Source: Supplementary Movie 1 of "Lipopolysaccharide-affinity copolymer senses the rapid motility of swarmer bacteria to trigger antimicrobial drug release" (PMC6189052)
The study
The authors make mesoporous silica particles (average diameter about 264 nm) covered by a positively charged copolymer held on by electrostatic attraction. The copolymer carries peptides that bind lipopolysaccharide, found on the outer membrane of Gram-negative bacteria. They test how the coated particles behave with moving bacteria.

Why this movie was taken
To watch the coating directly in a live swarmer colony of P. mirabilis on 1% agar, incubated at 37 °C for about 10 h. The particles carry no drug. The copolymer is labelled with the dye Atto 647N. One wide-field view, 20× air objective, 120 × 120 µm (512 × 512 pixels), camera at 30 frames per second. Illumination alternates: white light shows the colony; red light (633 nm) shows labelled copolymer as bright signal. White light is turned on at 0.588, 4.475, 9.604 and 15.909 s, red at 2.646, 7.416 and 11.989 s. No clock is printed; the first frame looks like red-light fluorescence. Particles can look larger than they are because contrast is enhanced and light scatters.

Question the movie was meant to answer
Where is the labelled copolymer, inside and outside the colony, and does its distribution change over time?

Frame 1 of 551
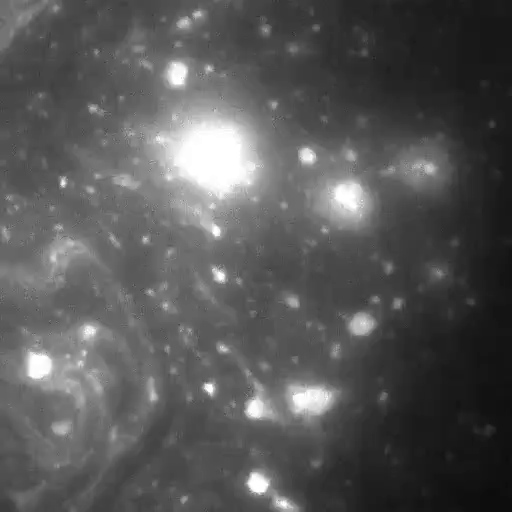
Swarming Proteus mirabilis cells are elongated and densely flagellated. They move over agar as rafts in a thin, self-made fluid film, and their flow can carry small objects along. Their outer membrane displays lipopolysaccharide, which is anionic. The silica particles hold the cationic copolymer only by electrostatic attraction, so a swarm offers it a competing surface: LPS, which its peptides bind and its charge favours. The experiment asks whether the coat stays on the particles or transfers to cells. Because the dye is on the copolymer, the signal follows the coat, not the silica.

At this moment the copolymer appears to be in two forms. Much of it sits in compact bright spots, from faint points to one intense mass several micrometres or more across, probably coated particles and their clusters, though glare exaggerates their size. A weaker, diffuse signal lies between them, drawn into curved, nested bands on one side of the field, as expected if copolymer coats aligned, swirling cells. Copolymer released into the fluid, or out-of-focus light, could also contribute. The signal fades toward the opposite side, possibly at the colony edge or from uneven illumination; the white-light view should show where the cells are. One frame cannot show motion or when any transfer occurred.

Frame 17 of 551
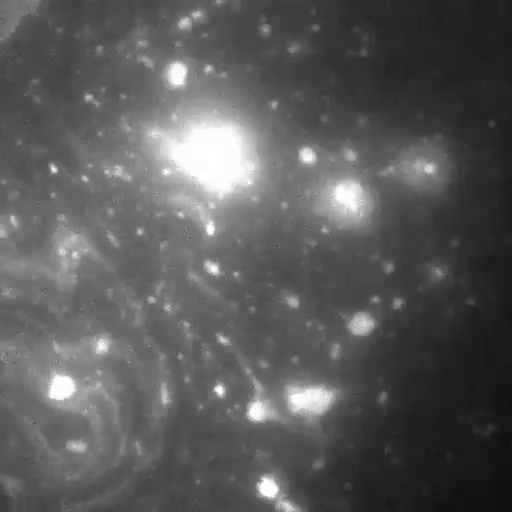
The swarm is carrying labelled copolymer with it while copolymer beyond the moving region stays put. Over about half a second, a bright cluster in the banded region travels 7 to 8 µm, roughly 14 µm/s. Its neighbours move the same way at somewhat lower speeds, and spots nearer mid-field shift only 2 to 3 µm. Higher up, smaller spots drift in a different, partly opposing direction. Such locally coherent streams fit flagella-driven rafts and the fluid they stir; diffusion would send neighbouring spots in unrelated directions. The particles are probably passive cargo.

The curved bands shift and deform along with the spots, so the diffuse copolymer is also in mobile material, either on cells or in their fluid. In the dimmer half, most spots and the hazy clusters hold position, probably stuck to agar outside the colony. This strengthens the idea of a colony edge near mid-field, though the largest mass is also still. Overall signal shows no clear change, so transfer itself is not seen here.

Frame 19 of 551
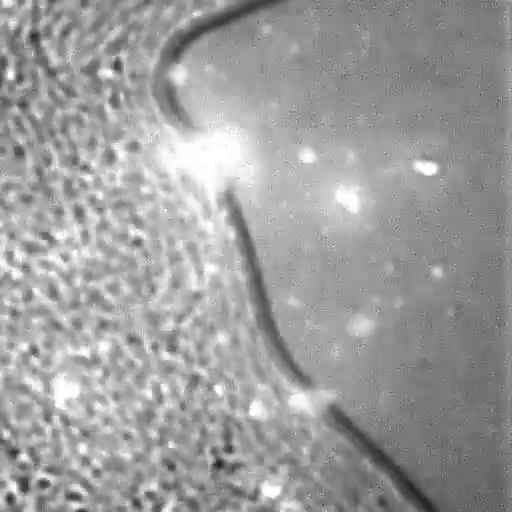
The swarm itself has hardly changed in about 70 ms; the white light now reveals its anatomy. Densely packed cells fill the side where copolymer was streaming, and a smooth dark line, probably the curved margin of their fluid film, separates them from bare agar. Along parts of this margin, cells form streaks parallel to the edge.

This confirms that the swirling bands lie within the colony, while the still clusters on the far side are on agar that the cells have not reached. Diffuse copolymer signal is therefore stronger where there are cells, which supports binding to their LPS. Copolymer dissolved in the swarm fluid would look similar, and uneven illumination remains possible.

The largest mass straddles the margin, as does a smaller cluster further along. Contact with the agar could explain why the mass stayed still, and this is where cells could strip coat from particles, though no stripping is visible yet. Fainter spots only lose contrast under white light; this is not loss of copolymer.

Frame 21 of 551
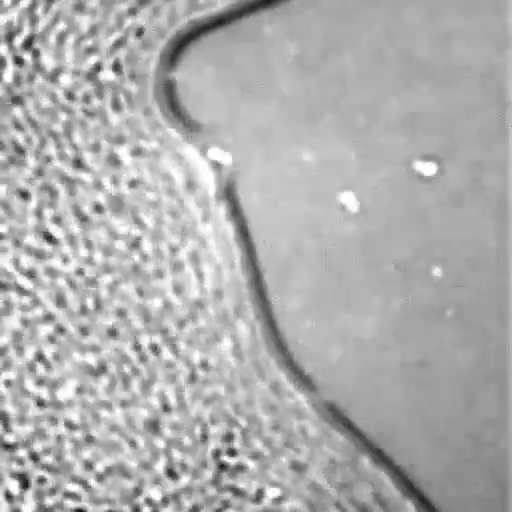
The swarm's margin holds its shape for 67 ms while the packed cells behind it stream on, shifting about 1 to 2.5 µm (roughly 20 to 35 µm/s). As red excitation fades out, the glow of the copolymer disappears, which is an illumination change, not release. This separates copolymer signal from solid bodies. The largest mass, which I had described as straddling the margin, is in white light a compact pair of bodies about 6 µm long, probably clumped particles, lying in a gap in the dark margin line. The film probably wets this clump, flattening its edge locally and perhaps pinning it there.

On the bare agar, fluorescence and body do not match. The farthest deposit, only a haze under red light, is a compact bright body, and so is the cluster nearest the colony; both are probably dense aggregates. A rounded deposit nearer the lower margin fluoresces clearly but has nearly vanished, so it may be a thin copolymer deposit or too few particles to scatter much light. The bright streaks along the margin persist, so they reflect at least partly edge-aligned cells or film optics and are not by themselves evidence of bound copolymer.

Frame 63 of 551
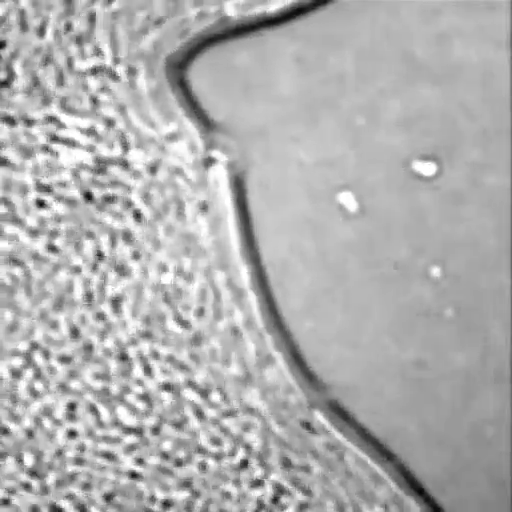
The swarm is advancing onto the bare agar. Over 1.4 s its margin creeps forward by roughly 1.5 to 4 µm, slowing as it goes and fastest on the two sides of the bay, whose rounded end sharpens into a corner. Behind it, cells stream at typically 20 to 24 µm/s, and some near the bay now lie in rows pointing toward the edge. The front moves roughly a tenth as fast as these cells, so much of their motion circulates inside the colony. The cells also move faster than the 14 µm/s of the quickest copolymer seen earlier, so the cargo probably lags behind the cells. The film probably limits advance, since cells must draw and spread fluid ahead of them.

The clump at the margin stays put while the film flows around it, and it now looks smaller and fainter, probably because fluid or cells partly cover it, though white light cannot exclude some loss of material. My suggestion that it pins the edge is weakened, although the margin line is still broken there. Clusters farther out remain stationary and untouched. White light cannot show whether copolymer is transferring.

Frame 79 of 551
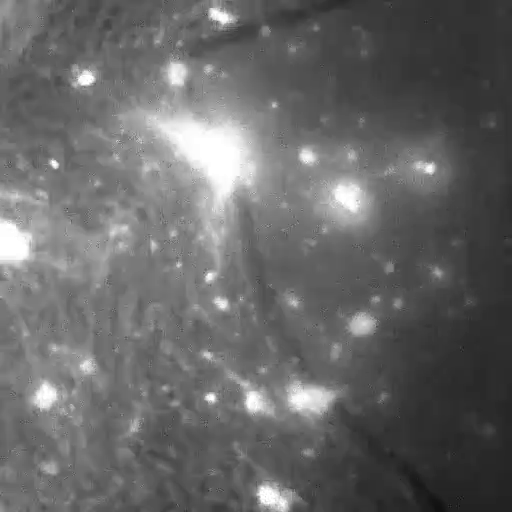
Swarm flow and cell contact are probably drawing copolymer from the clump at the margin into the colony. As its fluorescence returns, the signal forms a fan: one arm runs up the inner side of the bay wall, a few micrometres behind the dark margin, and a thinner tail follows the inner side of the edge below, while clusters on bare agar have roughly rounded halos. A second deposit at the margin has neighbouring streaks running inward. Coat transferred to LPS could make these shapes, as could sheared particles or copolymer in the fluid; the fan formed under white light, so its growth is not seen here.

The clump still fluoresces strongly, so it was mainly concealed when it looked faint in white light. Its saturated core is nevertheless about a quarter smaller than at the end of the first red-light period, while the nearest agar deposit is unchanged, so some material has probably gone into the arms. A rounded agar deposit still fluoresces despite being nearly invisible in white light, consistent with copolymer or sparse particles.

The bay's corner fills by about 3 µm while the lower margin barely moves. Inside, bright spots shift in different directions, so local streaming continues. Agar clusters stay fixed. Residual white light makes the diffuse signal unsuitable for comparing amounts.

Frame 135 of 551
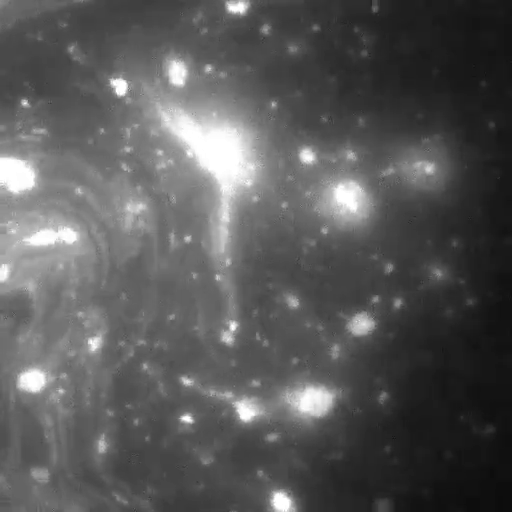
The swarm's flow is now drawing a lengthening thread of copolymer from the margin clump, so I can see transport into the colony that frame 79 only suggested. The tail grows by roughly 10 µm in 1.9 s along the inner side of the edge, with spots at its tip moving alongside at about 4 to 7 µm/s. Coated cells, sheared particles or adhesive polymer could form it. The clump stays anchored, but its saturated core shrinks by about 15% while the nearest agar deposit's does not, so the clump is probably being drawn down into the thread; saturation prevents measuring how much. A cluster beyond the upper arm moves about 8 µm toward the clump, so that arm may not be an outflow.

Deeper in, a large cluster moves about 15 µm while an elongated one enters behind it, amid curved bands that mark a turning stream. Diffuse signal is patchy, even among cells. Freely diffusing copolymer would probably blur narrow bands within about a second, so binding to cells is favoured, though stirring could renew them. Agar clusters stay fixed.

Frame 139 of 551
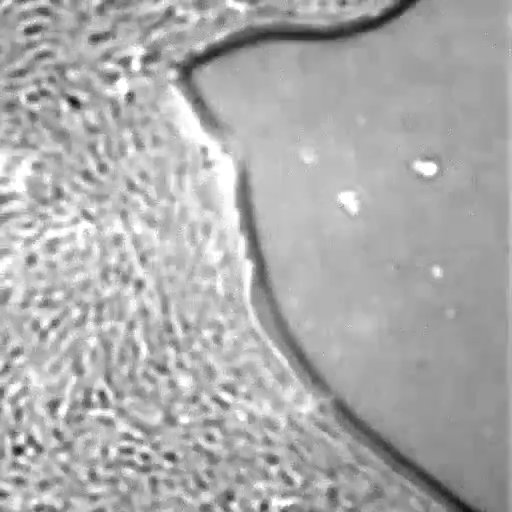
The swarm's margin and its copolymer strands barely move in about 130 ms, but the return of white light shows where the copolymer lies relative to the edge. The tail drawn from the margin clump runs a few micrometres inside the dark line, among or beside cells, so this copolymer is now within the colony. The upper arm also hugs the inner side of the edge, up to the bay's corner: shear along the boundary probably shapes both arms.

A bright cluster sits in the bay's corner, and the margin line is broken at both large deposits, so clumps probably alter local film wetting and may slow its spread. Below the main clump, a smooth cell-free strip up to about 5 µm wide separates cells from the outer line, consistent with fluid leading the cells. The bright lining there could be film optics as well as copolymer. Fading diffuse signal reflects the illumination switch.

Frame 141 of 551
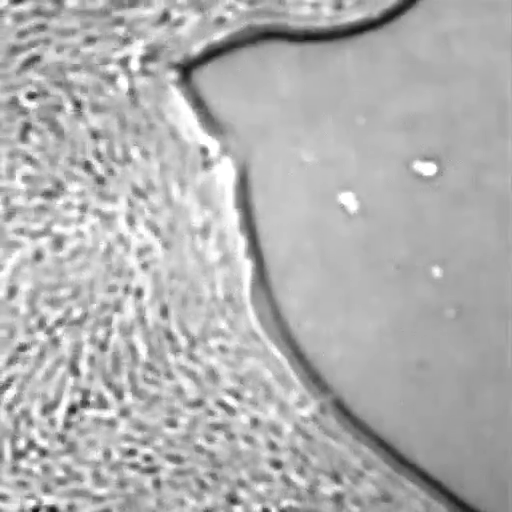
The swarm's cells are streaming toward the margin and then turning along it, even though the edge itself does not measurably move in 67 ms. Deeper in the colony, individual cells shift about 1.5 to 2 µm outward. Nearer the edge, others move a similar distance alongside it, away from the bay, so both groups travel at roughly 20 to 30 µm/s. The film boundary probably deflects this flow. It runs the same way the copolymer tail grew, which supports drag by cells and fluid as the cause of the tail.

As the red excitation fades, the bright patch deep in the colony gives way to ordinary cell texture, with no compact body like the agar clusters. Its signal may therefore have come from copolymer on cells or from sparse particles; this is not copolymer loss. The bright lining between clump and bay and along the cell-free strip persists, so much of it is probably film optics or scattering, and white light alone cannot map copolymer there.

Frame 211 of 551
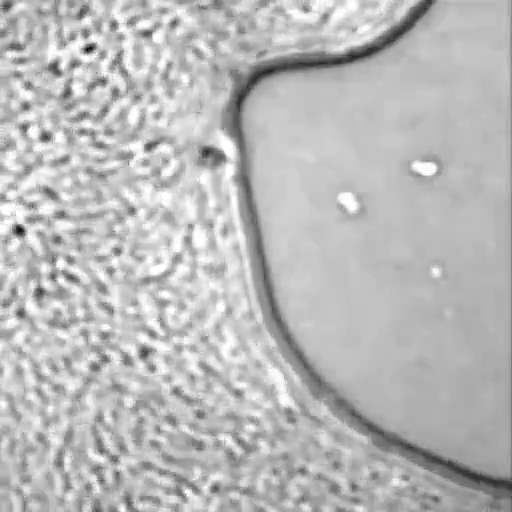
The swarm is filling the bay's corner rather than advancing evenly. After a slow start (about the first 0.8 s), the sharp corner rounds off and moves roughly 12 µm in the next 1.6 s, about 7 to 8 µm/s. Capillary tension probably helps, since it draws fluid toward sharp inward bends, while cells stream in behind. The upper margin and the far lower margin advance several micrometres, but the edge at and below the clump hardly moves. This revives local pinning as a possibility, although reduced fluid supply or the edge's own curvature could also hold it.

The margin line closes in front of the clump, which stays fixed as a dark body just inside it, so the colony has now enclosed this copolymer source. Cells largely fill the strip behind the film, and the bright lining thins under steady white light, supporting film optics as its main cause. Clusters on agar stay put and unreached. Transfer cannot be judged without red excitation.

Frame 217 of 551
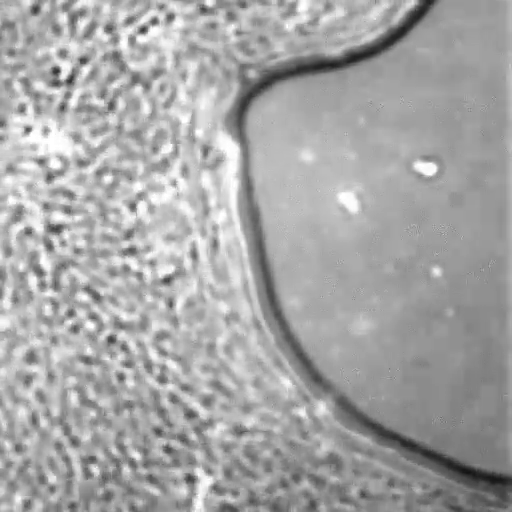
The swarm keeps filling the bay. In about 0.2 s its corner moves roughly 1.5 to 2.5 µm farther, while the upper margin, the far lower margin and the edge beside and below the clump each gain only about half a micrometre or less. The pattern still fits capillary filling of the inward bend, perhaps with local resistance near the clump. Just inside that held edge, cells lie in rows along it, as expected where the film boundary confines their movement.

Red excitation is starting to return, so copolymer begins to show over the cells. A patch deep in the colony and a narrow streak farther down light up where white light had shown only cell texture. This supports copolymer on cells or sparse particles carried among them, but not new release, since both brighten with the lamp. The clump's dark body fades as its own fluorescence fills it in, so it has not dispersed. On bare agar, two hazy deposits reappear without visible bodies, so a cell-free surface can also hold thin copolymer residue or sparse particles; diffuse signal alone does not prove LPS binding.

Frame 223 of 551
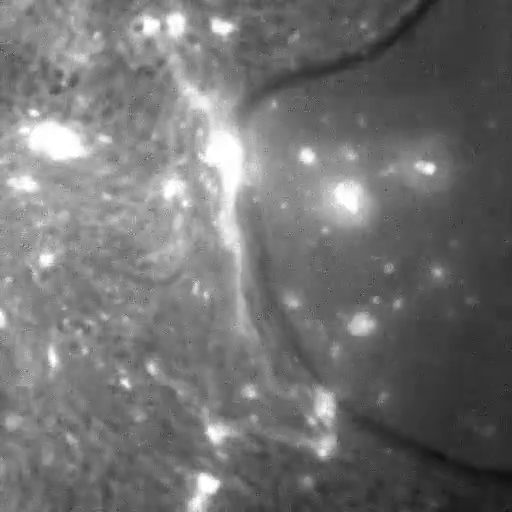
The swarm now holds copolymer in long trails well inside its margin, though these were laid down earlier: over 0.2 s the returning red excitation reveals them rather than creating them. From the enclosed clump, a tail runs about 50 µm along the inner side of the slow-moving edge, fading at its far end, as expected if cells and fluid keep dragging material from an anchored source. The upper arm no longer follows the margin but continues 15 to 20 µm into the colony. Because the bay's corner lay there before it filled, this arm probably marks copolymer overrun by the advancing film, though inward flow could also have drawn it out.

Farther down, strands link the second margin deposit to a cluster about 25 µm inside, so more than one deposit probably feeds the swarm. The large patch deep in the colony shifts only 1 to 2 µm. Clusters on bare agar stay fixed, and their halos may be glare. Coated cells, sheared particles and adhesive polymer remain possible carriers.

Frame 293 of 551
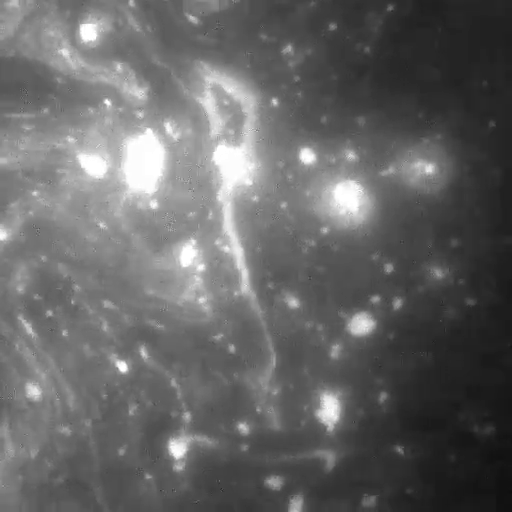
The swarm's flow is stretching and folding copolymer strands within the colony while the enclosed clump and the second margin deposit stay put. Over 2.3 s the clump's tail becomes narrower and reaches roughly 10 µm farther, and the clump's saturated core shrinks by about a third while the nearest agar deposit's does not, so the clump is probably feeding its strands. The upper arm first kinks, then doubles into a closed-looking loop still attached to the clump, so it is mobile material, not simply a residue left on the agar where the film advanced. The strand near the second deposit is pulled at both ends: its inner cluster is carried away, lengthening it from about 25 to 35 µm and dimming its middle, probably by thinning. A bead at its outer end moves off, breaks away after about 1 s and leaves a small hook lying clear of the deposit.

Strands that fold without blurring behave as cohesive material, which argues against freely dissolved copolymer. Copolymer bridging cells through LPS could give that cohesion, as could entangled, sheared particles.

Deeper in, the large patch travels about 20 µm toward the clump and rotates by more than half a right angle without dispersing, so it is probably a raft or aggregate bound together. Clusters on bare agar do not move. The drop in background since the previous frame is white light fading, so overall amounts cannot be compared.

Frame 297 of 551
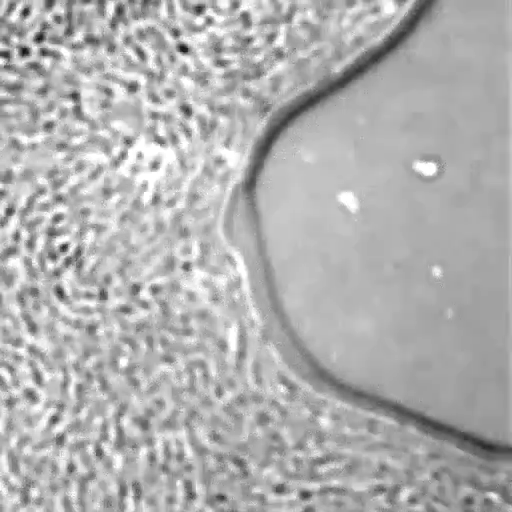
The swarm's margin and copolymer strands barely move in 133 ms, but the white light shows how the strands are held. For most of its length the clump's tail follows the line where packed cells meet a smooth, cell-free strip of film up to about 8 µm wide. Fluid is again leading the cells here, and cells sliding along that boundary probably keep the strand narrow and taut. Only its far end runs in among cells. The loop lies wholly among cells behind the margin, consistent with folding by their flow.

The bay has become a smooth curve. The second margin deposit, which lay at a break in the edge earlier, is now about 6 µm inside an unbroken line, so the colony has enclosed this copolymer source as well.

As red excitation fades, the large travelling patch turns mottled, with dark, cell-like marks within a bright patch. It could be a raft of cells carrying copolymer or fine particles, or an aggregate lying out of focus among cells. On agar, two deposits are compact bodies, while a strongly fluorescent one has almost no visible body, so copolymer signal does not simply track particle mass. That deposit could be shed coat or sparse particles.

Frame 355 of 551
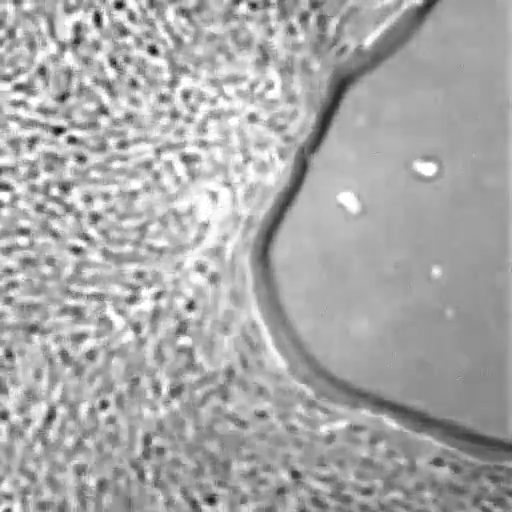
The swarm is now advancing mainly through the upper wall of the bay. Over about 1.9 s that front gains roughly 10 µm, slowly at first, then at about 5 to 7 µm/s, while the lower edge barely moves. Cells close in behind the leading fluid: the wide cell-free pocket near the old bay narrows, and cells beside it line up in rows, many pointing toward the edge. So fluid opens ground that cells then occupy, probably pushed by inward streams. The margin is no longer a smooth curve but angular.

The copolymer sources shift with this advance. The enclosed clump, visible as a small bright spot just behind the front, is no longer anchored: it is carried about 11 µm outward with the film. From deeper in, the large travelling patch keeps coming at about 9 µm/s and stops short of the edge, close to where the clump had been. It stays recognisable as a mottled ring, so it holds together as one body.

A small break appears in the front where it meets the position of a faint deposit on the agar, suggesting that thin copolymer or sparse particles locally alter wetting as the swarm reaches them. The two larger agar clusters stay fixed and unreached. The brightening of the patch at the end is red light beginning to return, not new transfer.

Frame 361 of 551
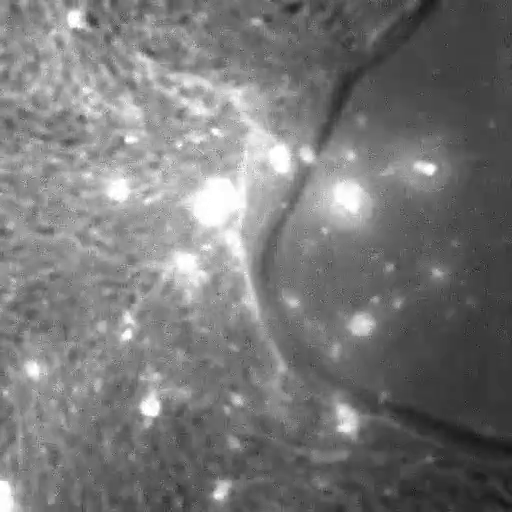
The swarm's upper front keeps spreading, and returning red excitation shows copolymer just behind it. In 0.2 s, that part of the margin gains about 1 µm while the lower edge hardly moves. A copolymer spot now lights up at the break in the margin and stays put, supporting the idea that a small deposit there locally disturbs wetting.

About 6 µm inside, a bright cluster joins a diffuse band reaching some 35 to 40 µm among the cells. No deposit lay on the agar at that place earlier, and the enclosed clump was being carried there with the film, so the cluster is probably what remains of that clump, its upper arm now forming part of the band. The band could be coated cells or sheared particles, but it appears as the lamp rises, so its formation was not seen.

The largest bright mass, at the head of the old tail, coincides with the patch I followed through white light. It is therefore probably the travelling raft, which has run up against the strand, rather than the clump that first fed it. The tail below remains narrow along the inner border of the fluid strip, consistent with continued tension. Deposits on bare agar stay fixed.

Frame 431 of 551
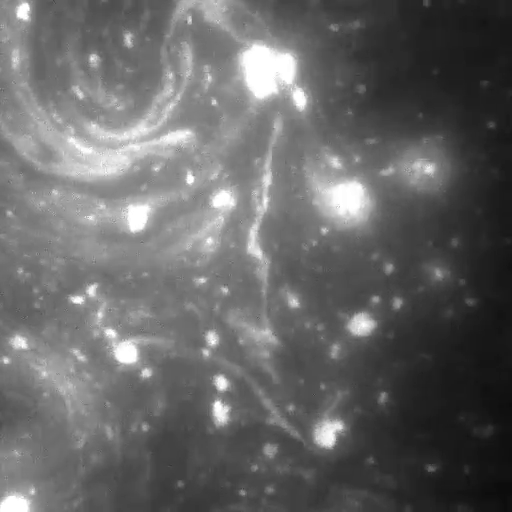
A swirling stream sweeps away the raft at the head of the tail, and then the cluster that is probably the remains of the first clump. The raft travels about 33 µm, first toward the old margin and then along it, speeding up from roughly 11 to 17 µm/s. Meanwhile the cluster drifts about 6 µm outward until it meets the small spot near the margin, which is still until then. The raft joins them at about 1.3 to 1.5 s, and all three are carried along together, so the stream gathers separate copolymer bodies into one.

The tail separates visibly from the raft about 1.2 to 1.6 s in. The freed end keeps following it instead of recoiling, so cells and fluid probably drag the strand more than elastic tension holds it, which weakens my reading of it as taut.

Deeper in, folded strands wind into nested arcs about 40 µm across, a vortex whose margin-facing side flows with the raft. The arcs stay distinct, favouring copolymer bound to cells or cohesive particle strands over dissolved copolymer.

The larger agar clusters stay fixed. Fading white light accounts for the darker background, and saturation hides any loss from the merged mass.

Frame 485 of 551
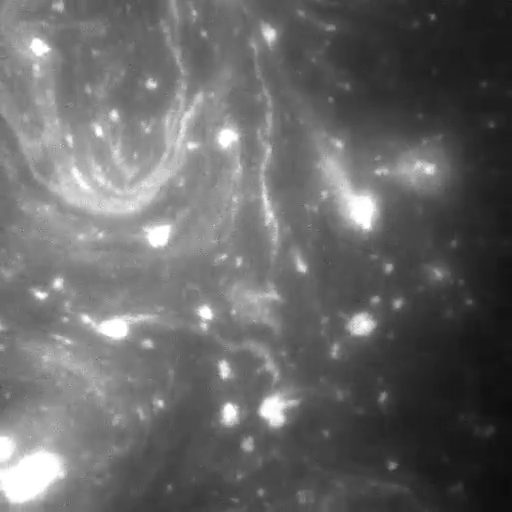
The swarm is now mobilising copolymer deposits that had been stationary. The deposit that had stood on the agar nearest the colony hardly moves for about the first second, then shifts 3 to 5 µm outward. It narrows and draws out a comet-like trail toward the colony interior. The advancing film has probably reached it, so cells or fluid can push the deposit and shear coat or particles from it; white light would have to confirm this. The two deposits farther out stay fixed.

Lower down, the second margin deposit travels about 13 µm inward and its strand buckles. The strand is therefore flexible and slackens as its ends approach.

The merged raft and clump leave the field, while the spot following them slows from about 11 to 8 µm/s. The freed tail trails behind, thinner and straighter. Deeper in, the vortex shifts several micrometres away from the raft's exit and its arcs tighten into a narrower U, while another large aggregate enters from the colony interior. Flow is redistributing copolymer, but a net gain on cells cannot be judged.

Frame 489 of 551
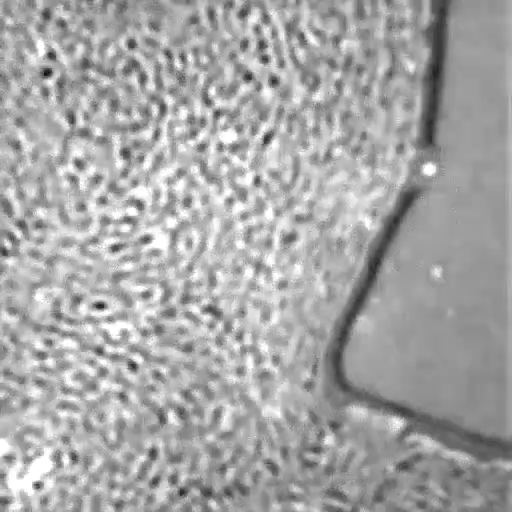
The swarm has advanced far enough to engulf some copolymer deposits while just reaching others. The margin and strands hardly move in 133 ms, but white light shows cells about 7 µm beyond the deposit that had drawn out a comet-like trail. This supports my frame 485 explanation: the deposit was already inside the colony, so cells and fluid could push and shear it.

The next deposit sits as a compact body exactly at a gap in the margin line, the clearest sign yet that deposits locally alter film wetting or its optics. This is the deposit that looks only hazy under red light. A third lies just outside the slanted edge, strongly fluorescent but nearly bodiless in white light, so probably copolymer or sparse particles on agar.

The freed tail, vortex and second deposit now lie well behind the front, among packed cells. Copolymer thus reaches deep into the colony through both overrun deposits and internal flow. The fading strands reflect the lamp change, not release.

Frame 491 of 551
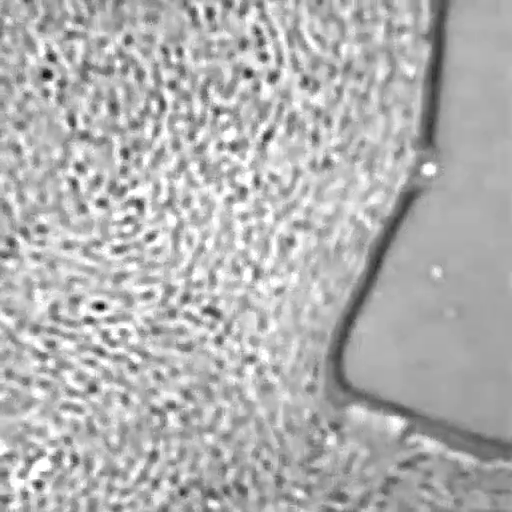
The swarm's cells stream coherently along the inner side of a margin that does not measurably move in 67 ms. Beside the upper and slanted edge they shift about 1.3 to 2 µm toward the remaining bend (roughly 20 to 30 µm/s), as expected where the film boundary deflects flow, so cells and fluid are being delivered to the part of the edge still lagging. Deeper inside, motion is slower and mixed: some groups shift 0.5 to 1 µm in different directions, others hardly move. Motion is therefore not uniform; the stillest bodies may be cells briefly jammed or touching the agar.

As red excitation fades, the aggregate that entered from the colony interior becomes mottled. Like the earlier travelling patch, it may be a raft carrying copolymer or fine particles, or an aggregate out of focus among cells. This dimming is not copolymer loss.

On agar, the strongly fluorescent deposit beside the slanted edge now disappears almost completely, supporting a thin copolymer residue or sparse particles. By contrast, the compact deposit in the margin gap stays bright, as does the lining inside the lower margin, so particle scattering and film optics contribute there. The gap remains open with no visible engulfment yet.

